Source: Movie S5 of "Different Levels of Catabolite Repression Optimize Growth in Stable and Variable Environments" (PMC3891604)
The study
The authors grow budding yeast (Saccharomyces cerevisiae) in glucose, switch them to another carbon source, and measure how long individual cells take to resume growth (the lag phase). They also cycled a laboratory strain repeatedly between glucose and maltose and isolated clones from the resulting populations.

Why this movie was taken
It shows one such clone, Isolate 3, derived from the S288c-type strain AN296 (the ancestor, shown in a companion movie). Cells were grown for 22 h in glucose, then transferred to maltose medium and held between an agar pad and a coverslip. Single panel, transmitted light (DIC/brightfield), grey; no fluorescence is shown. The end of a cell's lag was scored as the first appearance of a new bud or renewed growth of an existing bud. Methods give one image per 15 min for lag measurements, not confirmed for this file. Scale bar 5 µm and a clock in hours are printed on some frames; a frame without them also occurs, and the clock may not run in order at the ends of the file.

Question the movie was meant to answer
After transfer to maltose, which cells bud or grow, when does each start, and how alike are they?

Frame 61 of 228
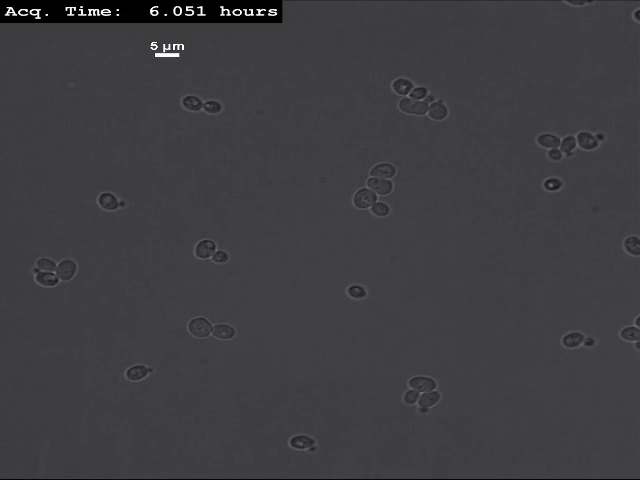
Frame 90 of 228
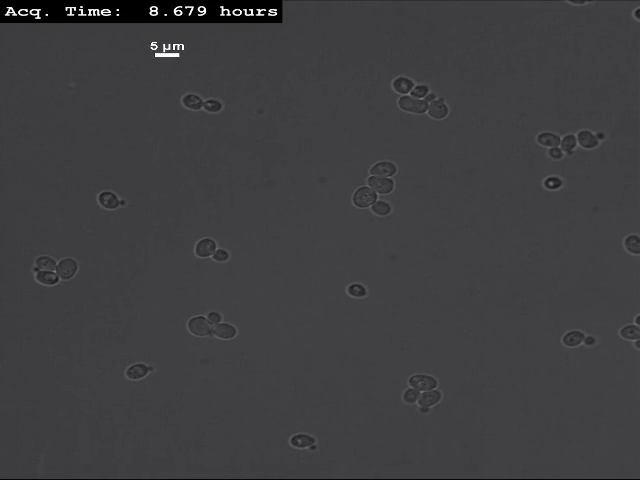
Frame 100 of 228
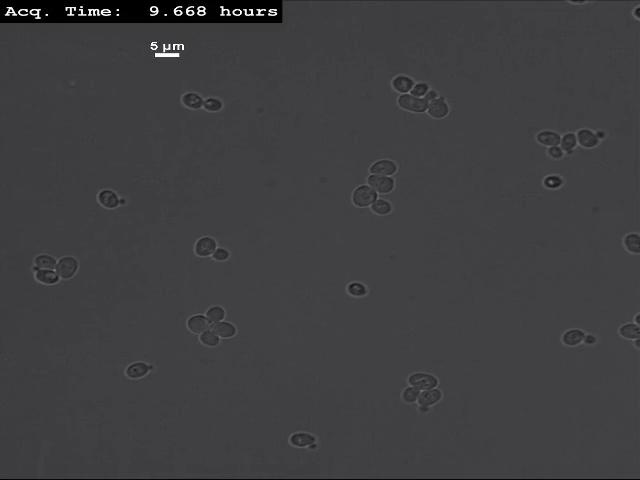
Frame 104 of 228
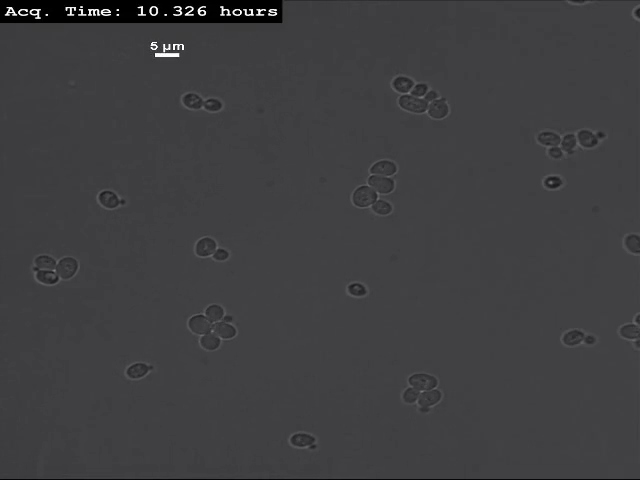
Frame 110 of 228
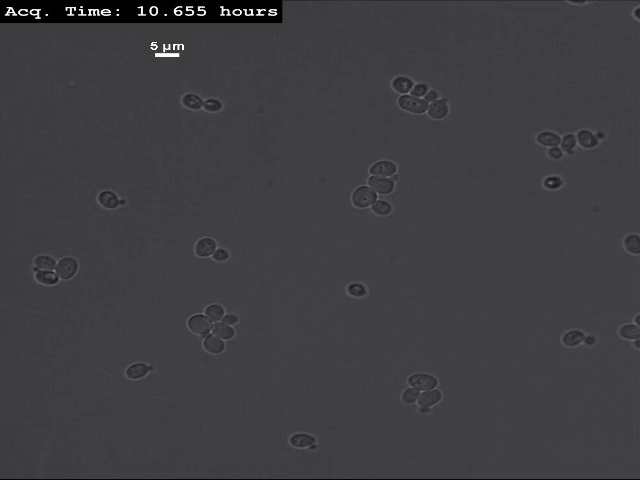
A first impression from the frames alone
A smooth interior with a single small dark granule appears in some lagging cells hours before budding or swelling. Seen: in the trio, the right cell loses its bright patchy interior and shows a central dark dot from about 6 to 7 h, and the upper-left cell shows one near 8.7 to 10 h; both bud at about 12.6 h. The larger cell of the uppermost pair shows a dark dot around 17 to 19 h (frames 175 to 194), close to the time it turns pale and enlarges. The large cell above the first family also has a dot from about 10 to 15 h, but its own restart is not resolved. The isolated tiny-budded cell in the same close-up keeps a banded, granular interior and never restarts. Inference: the vacuoles may have fused into one large compartment holding a mobile polyphosphate or autophagic body, so vacuole remodelling could mark cells nearing recovery. It could also be a lipid droplet, a nucleolus or a focus effect. The notes describe the paling but not the granule.

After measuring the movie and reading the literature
Drifting dark specks in pale, waiting yeast cells
After yeast are moved from glucose to maltose, small dark specks that come, go and shift position were detected before budding in 10 of 13 cells that restarted and also in 3 of 7 cells not seen to bud, mostly once the cell interior had become pale and even, so the speck is not shown to be a sign of recovery in its own right.

Yeast given maltose after glucose must wait before growing. In this movie some waiting cells lose a strongly patterned interior, become pale and even, and show a small dark speck. The first reader proposed that it marks a remodelled vacuole in cells near recovery. That mechanism cannot be tested here: there is no label for vacuole, lipid or polyphosphate, and no z-stack.

The specks are real. An isolated-dot detector on 30 founders over 56 acquisitions recovers them at the named places, well above image noise. They come and go, shift by several pixels and are often more than one. Two details are wrong: the trio's right cell has no strong dot at 6-7 h, and the tiny-budded cell said to stay dot-free has three late detections.

As a sign of recovery the speck is unproven. It was detected in 10 of 13 restarting cells and 3 of 7 not seen to bud (p=0.17); ten founders have no usable fate. Its clearest companion is a smooth interior: 2 detections in 273 strongly patterned cell-frames, against about 8-13% in smoother ones of either fate. In the smoothest class the rates are 12% and 10%, the latter from only 29 cell-frames. Some results point the other way: restarters are higher in every smoothness class, per-cell rates differ (p=0.04), and up to 7.5 h specks were found in 5 of 13 restarters and 0 of 7 others. A weak link beyond paling therefore remains possible. Whether specks follow swelling varies: yes in one of three cells checked.

The ancestor movie shows specks in pale cells of one cluster, one of which restarts, and none in the dense neighbours examined. Isolate 1 shows them in a pale cell that had not budded by 7.8 h and later grew. Both were judged by eye.

Early paleness itself separates fates better: 10 of 13 restarters are smoother in the first 2 h than any of the 7 others (p=0.003), though late restarters overlap them. Greater internal motion is not shown: pattern correlation is lower in early restarters, but absolute change is equal.

The nearest paper opened follows label-free lipid droplets that stop moving as starving cells acidify; another reports shrinking cells and swelling vacuoles. The source paper's Figures 3 and S3 show lag distributions only, and the passages read mention no internal specks. What is left is a small description, in a few cells, of a known kind of starvation change.

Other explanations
1) Vacuole fusion into one compartment with a polyphosphate or autophagic body that marks coming recovery. For: mobile dot in a smooth field; early-window 5/13 vs 0/7. Against: no vacuole border resolved, several specks in many frames, dots in 3/7 cells not seen to bud, none before bud in 3/13 restarters. Marker with this mechanism about 0.07; identity as a vacuolar particle alone about 0.3, untested. 2) Lipid droplet in a more fluid cytoplasm. For: droplets can be followed without label and lose mobility as cells acidify (PMC8594939). Against: 20 min sampling cannot measure diffusion, and absolute change is no greater in restarters. Identity about 0.35, untested. 3) Nucleolus: large shifts and disappearance argue against; 0.05. 4) Focus: interiors invert on refocusing (f134) and the chamber drifts early, so focus probably explains part of the coming and going. Against as full cause: dots in some cells and not others in the same frame; 0.15. 5) Compression or noise: depth 10-25 grey levels against blank frame-to-frame SD 0.37; 0.02.

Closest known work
Nearest opened: PMC8594939. Starving yeast split into respiring and non-respiring fates; lipid droplets seen without label lose mobility as cytosolic pH falls, at different times in the two fates. Same: small label-free bodies whose behaviour differs with cell state in a carbon shift. Differs: entry into starvation, pH measured. Left as new: only a description of specks in pale cells during glucose-to-maltose lag, without identity or proven link to fate. PMC4811765 (opened): glucose starvation shrinks cells about 15%, enlarges the vacuole (0.25 to 0.40 of the cell) and confines particles; acute, not lag exit. PMC6211830 (opened): glucose-maltose lag tied to respiration; no granule or vacuole shape in passages found. PMC13622002 (opened): arrestors and recoverers pre-exist; no granule in passages found. PMC4850707 (abstract only): fluid-to-solid cytoplasm in dormancy. PMC11062380 (abstract only): starvation vacuole fusion and lipophagy. No paper found that reports a speck as a sign of coming restart; the search was limited to open titles and abstracts.

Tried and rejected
A plain dark-blob filter scored dense patterned cells highest and was replaced by an isolated-dot score. A first tracking script returned nothing. Frame-to-frame correlation looked like stirring in restarters; the absolute-difference control removed the claim of greater motion. Repeated-frame noise checks understate real noise because repeats are copies. My earlier statement that the dot follows swelling holds in 1 of 3 cells checked and is withdrawn as a rule. The Isolate 1 pale cell later grew, so it is no evidence of specks in non-recovering cells. Tracks inside colonies drift onto neighbours and were not used. Still needed: blind scoring on raw stacks, z-stacks, and vacuole, lipid and polyphosphate labels; none can be done from this file.

